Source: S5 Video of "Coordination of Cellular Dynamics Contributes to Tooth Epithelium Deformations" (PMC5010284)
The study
The authors culture slices of embryonic mouse molar tooth germs and use live confocal imaging to follow cell movement, cell division and tissue shape in the tooth epithelium, and they also examine actin regulation.

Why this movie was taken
It compares individual cells at short time scale in three parts of the tooth epithelium. YFP-tagged actin (green) was introduced into random cells to show their boundaries, so only some cells are labelled. The grey background is probably transmitted light (not stated). Three stacked panels, labelled in the frames: Region1, dental lamina (top); Region2, enamel knot (middle); Region3, growing apex of epithelium (bottom). No drug or mutant treatment is mentioned. The printed clock runs from 0.0 to 124.7 sec in the usable frames; the frame interval is not stated. There is no scale bar in the frames. The exact embryonic stage and mouse line for this movie are not stated.

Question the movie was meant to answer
How do the labelled cells and their edges behave over about two minutes in each region, and do the regions differ or look alike?

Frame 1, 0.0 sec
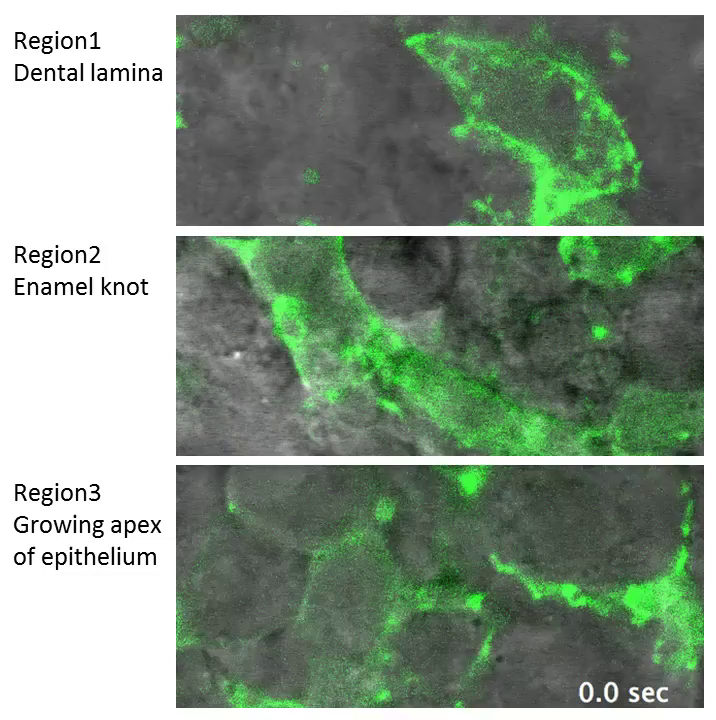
The molar tooth germ is an epithelium that buckles into the underlying mesenchyme. The dental lamina links it to the oral surface, the enamel knot is a signalling centre that, in other work, is largely non-dividing and secretes factors such as Shh and FGFs, and the growing apex extends downward around the mesenchyme. In epithelia generally, cells hold together through cadherin junctions backed by cortical actin, and myosin pulling on that actin, together with actin polymerisation, lets edges shrink, bulge or protrude within seconds to minutes. The movie asks whether this edge activity differs between the three regions.

At the start, YFP-actin is concentrated at cell margins in all three. The lamina cell has a sharply outlined, tapered body and a dense actin patch where it narrows, probably at a contact with a labelled neighbour. The enamel knot cells are elongated and lie end to end, with more YFP-actin through their interiors, perhaps unpolymerised actin or simply higher expression. At the apex, a labelled cell sends a thin, beaded process between rounded unlabelled neighbours; it could be a protrusion or a thin optical slice of a squeezed cell body. Actin clumps along these edges are candidate sites of remodelling, but one frame cannot show whether they are active.

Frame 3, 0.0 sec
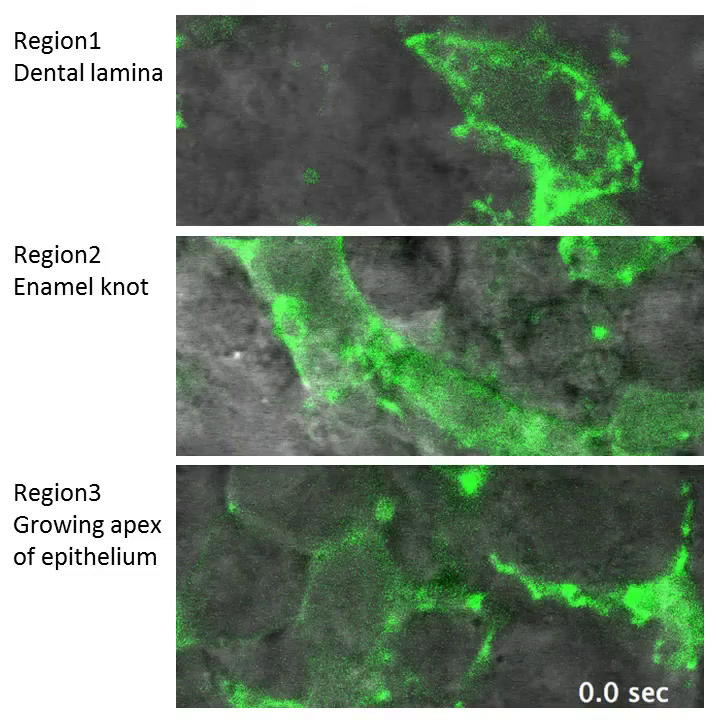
The cells have not visibly changed in any region, and the clock still reads 0.0 sec, so essentially no biological time has passed. The lamina cell keeps the same outline and dense actin patch, the enamel knot cells keep the same end-to-end contact, and the thin process at the apex keeps its length and its beads. The unlabelled tissue looks slightly darker in the lamina and apex, but this is a shift in background brightness without any movement of cell borders.

This match cannot be read as evidence that the edges are stable. Cortical actin in other cells typically turns over in seconds to tens of seconds, so remodelling would need a later clock time to show. These outlines are therefore the baseline for all three regions, and whether the actin clumps are active or the apical process is a true protrusion remains open.

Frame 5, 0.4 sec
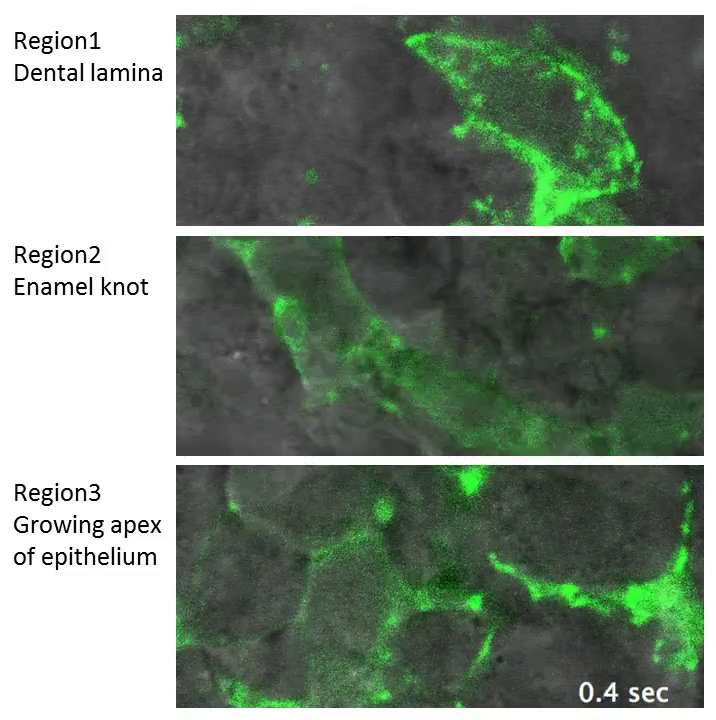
The cells hold their shape and contacts in all three regions, as expected over 0.4 sec, when an actin-driven edge would usually move too little to see. The enamel knot's YFP-actin looks much weaker, but the cells have probably not lost actin: the transmitted-light tissue dims in the same step while every border and actin clump stays in place, so this is a brightness change in that panel. Real filament disassembly would not darken the unlabelled neighbours too.

In the dimmer view, the enamel knot cells still show diffuse YFP-actin inside, with denser actin where the two elongated cells meet and in a small ring on one flank. The ring could be cortex around a small bulge or an internal compartment; only later movement could separate these. The earlier comparison of interior signal between regions should be held loosely, because panel brightness is not constant; edge position is the safer measure of activity.

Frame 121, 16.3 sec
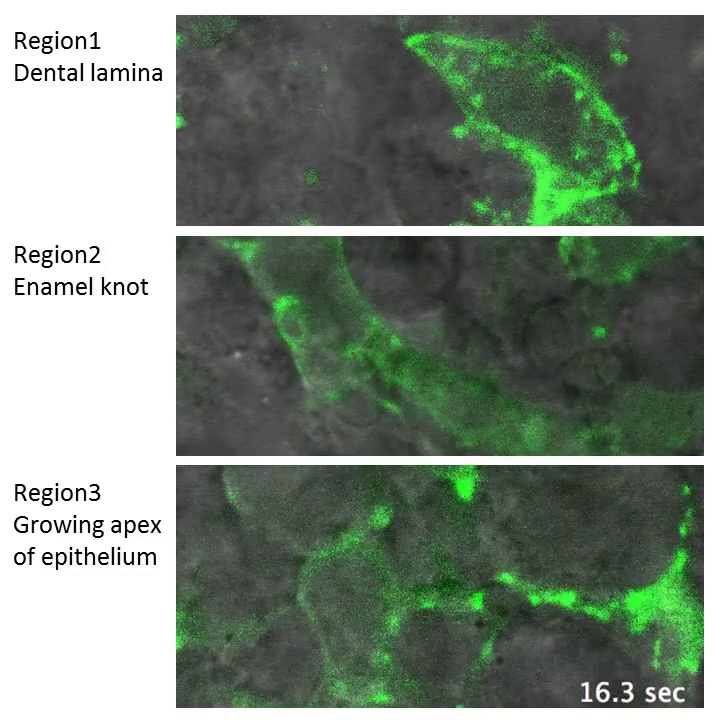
The apex cells are now changing shape within seconds, while the lamina and enamel knot cells largely hold their outlines. The thin process between the rounded neighbours keeps its reach for about the first 10 sec; its tip then drops and draws back slightly, and YFP-actin thins just behind it. Over the same interval, the faintly labelled cell nearby loses its angular corner and bows outward along one side, and its lower part narrows.

Actomyosin tension redistributing along the cortex, or neighbours pushing, could produce such small, local shifts; the movie does not show which. Structures move in different directions, so sideways drift of the slice is unlikely, but a slight focus change could explain some of it, since signal also fades at another apical border.

The moving tip makes a flexible process or cell margin more likely, without proving active protrusion. In the enamel knot, the small ring persists in place without visibly growing, so it gives no sign of an expanding bulge.

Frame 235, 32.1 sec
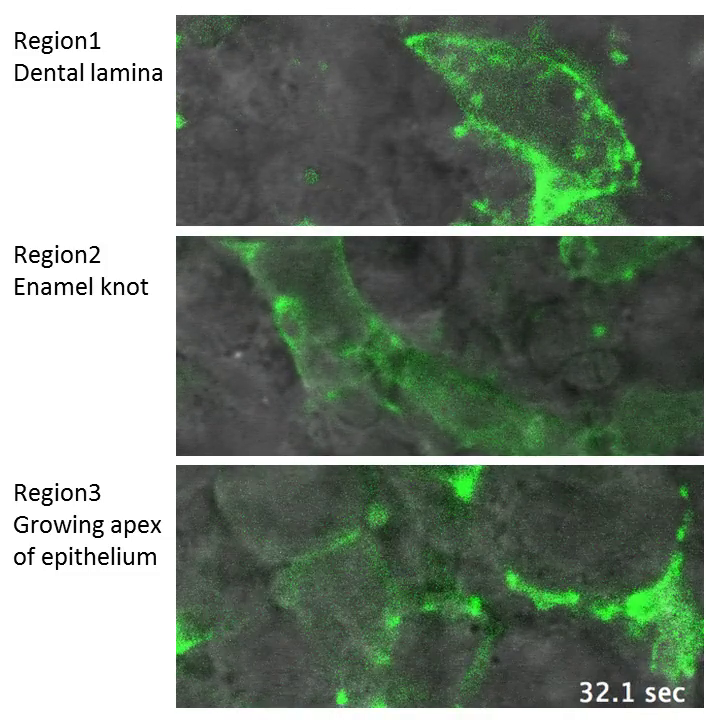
The labelled apex cells keep reshaping, while the lamina and enamel knot cells almost hold their outlines. The faintly labelled apex cell pushes a broad, rounded lobe outward over the whole interval, continuing the bowing seen earlier. YFP-actin at the lobe's front becomes dim and diffuse, while the margin facing the large rounded neighbour straightens and stays denser. This resembles a pressure-driven bulge through weak cortex, as in blebs of other cells, but without a membrane marker that is a guess. Pushing neighbours could also do it: the rounded neighbour's border shifts outward too.

On the lobe's other side, a long, faint labelled strand shortens into a compact, bright wedge, suggesting retraction or a contracting edge. The beaded process draws back slightly further at its tip, and its YFP-actin thins between two beads near the cell body.

A focus change remains possible, since the bulging cell's lower border fades, but the steady, differently directed movements argue against simple drift.

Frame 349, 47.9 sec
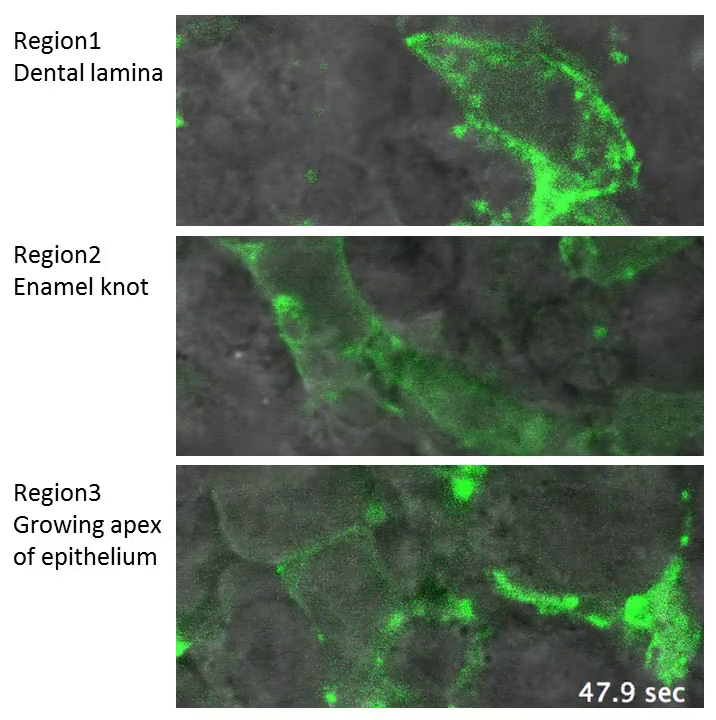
The apex cell's lobe first keeps lengthening, then is pinched into a corner. Its tip advances until about 41 sec while the rounded, unlabelled neighbour below closes in and narrows it; only then does the tip draw back, and by 45 sec it is a pointed corner that is still withdrawing slowly at 47.9 sec. YFP-actin becomes concentrated at that corner and along a straighter margin below it. In blebs of other cells, expansion takes about 10-30 sec and retraction by the reformed actin cortex one to two minutes [PMC4632591]. Here the lobe is lost within a few seconds of its furthest reach, so squeezing by the neighbours probably explains it better, although a myosin-driven pull is not excluded.

The beaded process now extends at its tip, reversing the earlier retraction, while the inner end of its outer segment stays nearly in place. It therefore lengthens rather than simply shifting, by roughly a sixth of its visible length. Near the cell body its YFP-actin breaks into a separate bead, probably a thinned or out-of-plane stretch rather than severing. A focus change may contribute, since other apical borders also sharpen or fade.

The lamina and enamel knot cells hold their outlines, so the regional contrast persists.

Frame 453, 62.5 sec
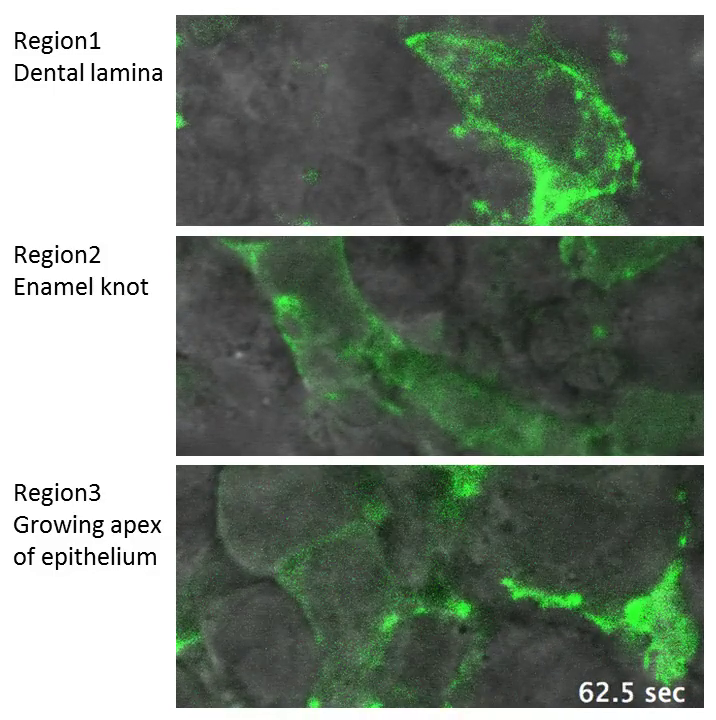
The apex cell keeps its pointed corner until about 58 sec, then within a second or two loses the sharp YFP-actin spot there as the signal spreads into a broader, diffuse wedge. Its side below the corner turns from nearly straight to inwardly curved, fitting the convex, unlabelled neighbour, whose outline becomes rounder and more complete. This strengthens the idea that neighbours help mould the corner, although an actively shrinking labelled cell could look similar. The actin focus may be dispersing as the load on the junction changes, but that is a guess: softer corner signal with crisper neighbour borders could also come from a small focus change.

The beaded process draws back again at its tip and thins, while its inner bead stays nearly in place, so it shortens after its recent extension. Such reversals suggest a fluctuating edge rather than steady outgrowth. Nearer the cell body, the gap around the separated bead partly fills with YFP-actin, supporting the view that the process was never severed.

The lamina and enamel knot cells still hold their outlines.

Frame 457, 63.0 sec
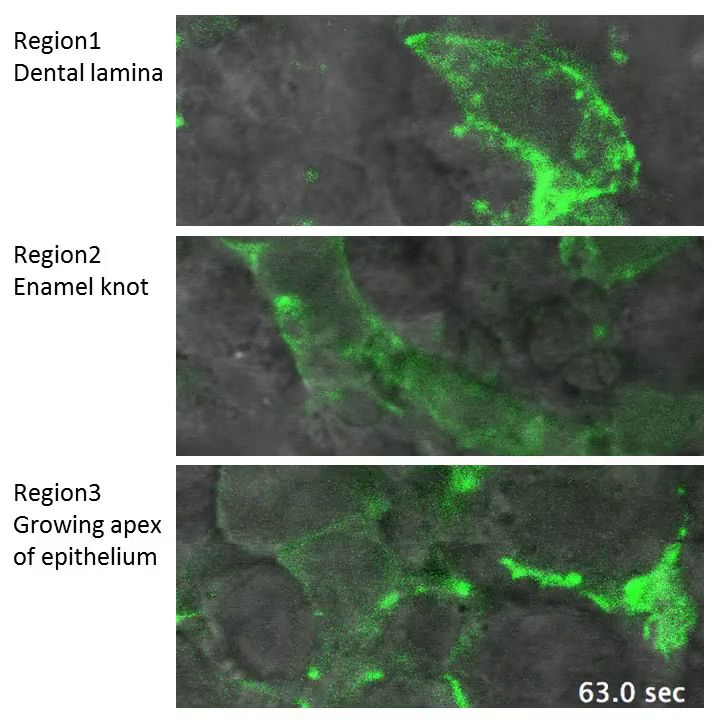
The labelled apex cells are being carried passively as the whole field shifts, rather than moving themselves. Within 0.5 sec the faintly labelled cell, the beaded process with its cell body and the unlabelled neighbours all shift the same way, bringing new YFP-actin-labelled margins into view behind them. This is far faster than the earlier edge changes, and the process keeps its length and bead spacing.

The shift is near zero at the top of this region and grows steadily toward the bottom, so the cells look slightly flattened. A specimen moving during a line-by-line scan would give this pattern, whether the slice slipped or the microscope stage was moved; the displacement has almost no sideways part. A sudden tissue contraction could also compress cells, but it would be less likely to follow the scan lines so evenly.

The apex field can therefore move as a whole, which calls for more caution about the earlier small, same-direction displacements, though not the reversals in process length. The lamina and enamel knot cells do not visibly change.

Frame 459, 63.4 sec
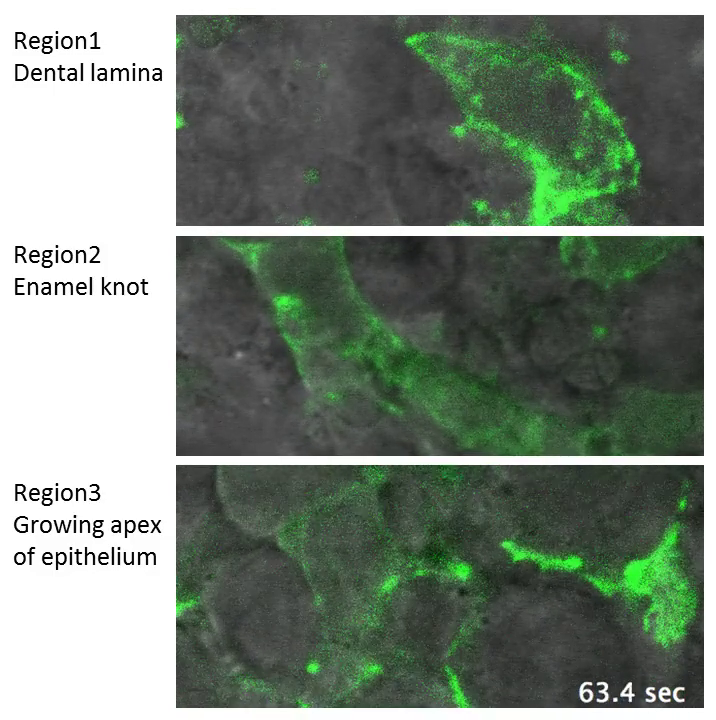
The apex cells are still being carried along by the field shift, and they regain their height rather than reshaping themselves. All the labelled margins and unlabelled neighbours keep moving the same way, but now the shift is largest at the top of this region and fades toward the bottom, the reverse of the previous step. The labelled cell body, flattened at 63.0 sec, is taller again, and the beaded process keeps its length and bead spacing.

This complementary pattern strongly supports a displacement that happened partway through a scan: lines recorded early had not yet moved, and they catch up here. A real contraction would have to relax in the opposite order within 0.4 sec, which is much less likely. The flattening was therefore probably a distortion of the scan, not strain in the cells. Once the displacement is allowed for, the same cells and borders reappear unchanged and equally sharp, with no sideways part, so a stage move fits at least as well as a slip of the slice.

Apical edge activity is now best judged relative to neighbours, since positions have been reset. The lamina and enamel knot cells do not visibly change.

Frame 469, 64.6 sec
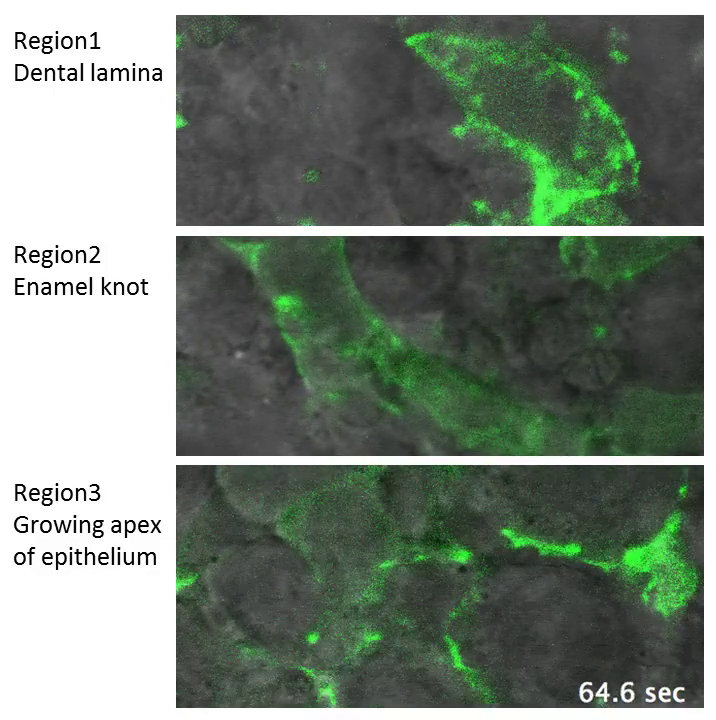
The apex cells are carried along by a second, separate shift of the whole field, not by their own edge activity. They stay in place until 64.2 sec, then within 0.4 sec labelled and unlabelled cells move together in the same direction as before. The shift is slight at the top of this region and largest at the bottom, where more YFP-actin-labelled margin comes into view.

The labelled cell body looks shortened again, and the strand joining it to the beaded process lies flatter and thinner. The process keeps its reach and bead spacing along its length, so there is no clear extension or retraction. As before, a stage move or slice slip partway through a scan would explain this; if so, the cells should regain their height in the next scan. A real contraction would leave them compressed.

The lamina and enamel knot cells do not visibly change. If the regions were recorded separately, which is likely but not stated, their stillness during these jumps says nothing about regional cell behaviour.

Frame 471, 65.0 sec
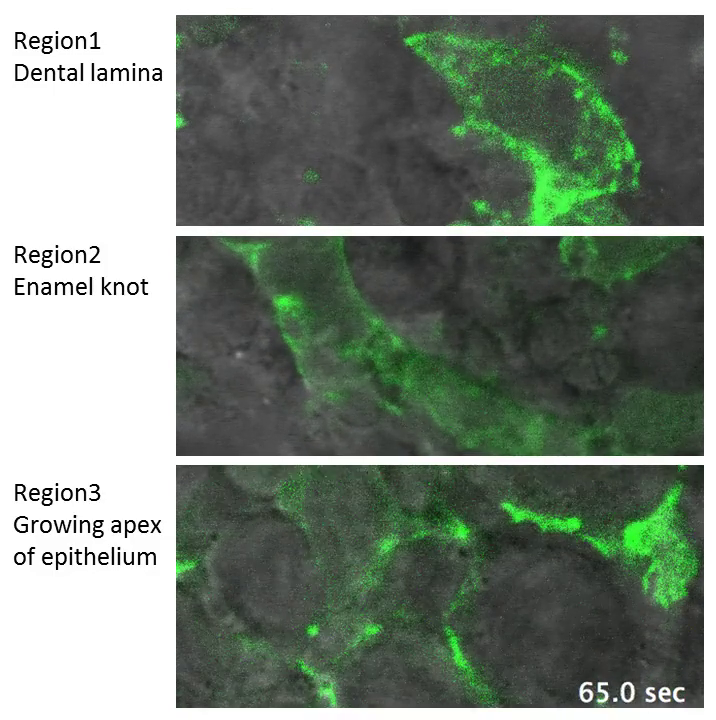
The apex cells complete the second displacement, and they regain their height as predicted, so the apparent compression at 64.6 sec was a scan distortion rather than a contraction. Labelled margins and unlabelled neighbours again move the same way, with the largest shift at the top of this region and little at the bottom. The labelled cell body is taller, and the large rounded neighbour beneath the process recovers its height too. A real contraction would have left them squeezed, or needed an equally fast, line-ordered relaxation. The two jumps have the same direction and nearly the same size, with no sideways part, which fits a stepwise move of the microscope stage better than random slipping of tissue, although the cause is not stated.

The beaded process keeps its reach and bead spacing, so the jump produced no clear extension or retraction. Its connecting strand regains its slope and thickness, so its earlier thinning was probably not loss of YFP-actin. The signal between this strand and the cell body is faint, but about as faint as it was before the jumps, so nothing points to severing here.

The lamina and enamel knot cells do not visibly change.

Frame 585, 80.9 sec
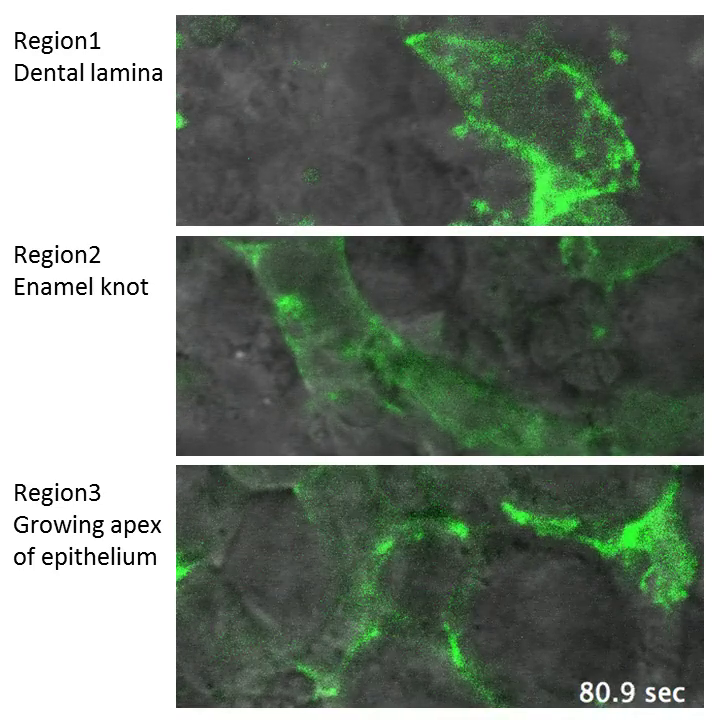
The apex cells reshape again now that the field is still. The beaded process rejoins its cell body: YFP-actin fills the gap beside the body by about 67 sec and the thin stretch farther out by about 71 sec, making one continuous strand while the tip stays nearly in place. By 80.9 sec the outer stretch has thinned again although the link to the body stays strong. Refilling without tip movement fits actin redistributing along a narrow process, or parts of it tilting through focus.

The faintly labelled cell's wedge narrows to a pointed corner as the large unlabelled neighbour beside it loses its round outline and becomes angular. Pressure between the cells or junctional tension could straighten such borders, much as it may have shaped the earlier corner. A separate actin spot below shrinks steadily and disappears by about 74 sec, through disassembly or by leaving the focal plane.

The lamina cell holds its outline. In the enamel knot, the walls of the small flank ring thin while its dense cap persists, so it shows no sign of an expanding bulge. Another labelled enamel knot cell draws a tiny bump on its margin out into a short, actin-tipped peg by 80.9 sec, so edge activity is not confined to the apex, though reshaping is strongest there.

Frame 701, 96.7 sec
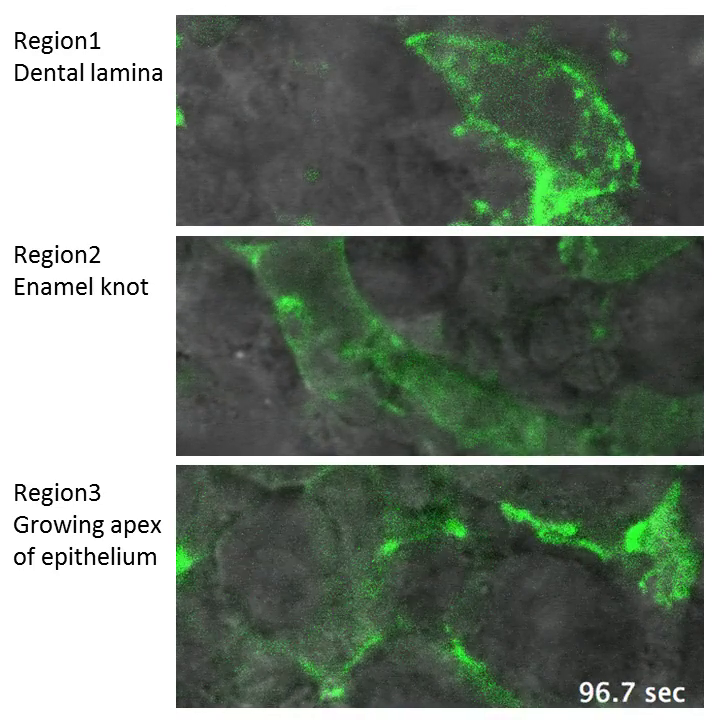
The apex cells keep remodelling, and the link between the beaded process and its cell body gives way again. The joining YFP-actin strand is continuous until about 86 sec, thins from about 89 sec, and is a clear gap by 96.7 sec, while the tip and the dense spot on the body hardly move. The process is therefore not visibly retracting. Actin may be leaving a narrow neck, or that neck may be slipping out of the focal plane. Because earlier gaps closed again, this one is not evidence of severing.

Among the neighbouring cells, a short labelled edge gradually tilts from steep to slanted, by nearly 30 degrees, as the unlabelled cell beneath it seems to broaden. The large neighbour that had become angular rounds up again, so that change was reversible. Shifting pressure or junctional tension could drive both changes, although a small focus shift may contribute.

The lamina cell keeps its outline. In the enamel knot, the actin tip of the small peg separates from its cell's margin by about 85 sec and travels steadily away, toward a stationary actin spot nearby, while the cell outlines around it stay put. It may be the tip of a thin protrusion whose shaft is too faint to see or lies out of the plane, or a released actin-coated fragment or vesicle; the movie cannot separate these.

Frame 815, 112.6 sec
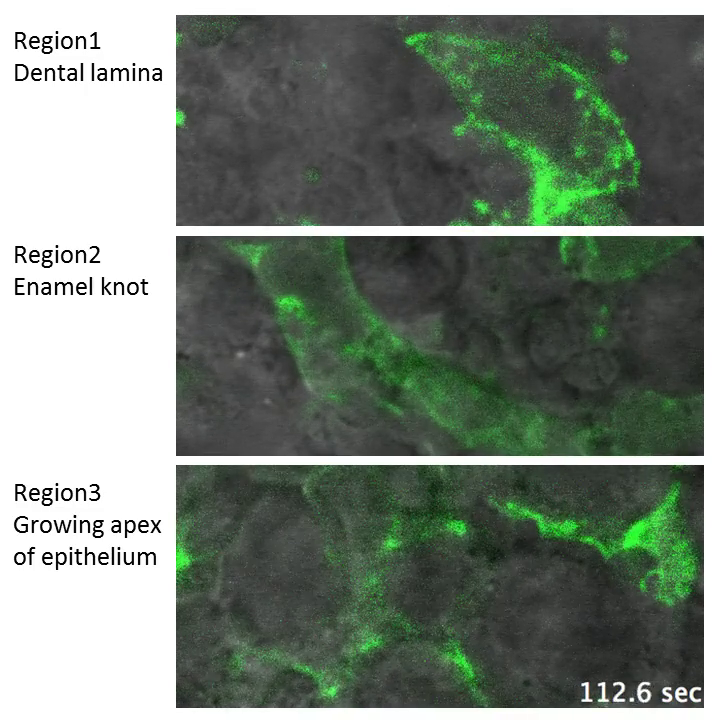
The apex cell's beaded process extends at its far tip and is linked to its cell body again. From about 106 sec a thin, faint YFP-actin extension grows beyond the blunt outer bead, while the middle bead hardly moves, so the process lengthens rather than slides. By 112.6 sec a thin strand meets the dense spot on the body, so the gap at 96.7 sec was not severing. Actin polymerisation could push the tip outward, but a sheet-like margin tilting into focus could look similar, especially as both ends gain signal.

The short labelled edge between the neighbouring cells tilts slightly further until about 103 sec and then swings partway back toward steep, recovering only about a third of its earlier tilt, probably as tension or pressure across the contact shifts again. Nearby, a thin labelled border broadens into a diffuse patch.

In the enamel knot, the detached actin spot keeps moving toward the stationary one but slows, and by 112.6 sec the two lie close together. A third labelled cell there gains an actin spot that sharpens near its edge. The flank ring has lost most of its lower wall and looks more like an arc under its dense cap. Overall outlines there and in the lamina persist.

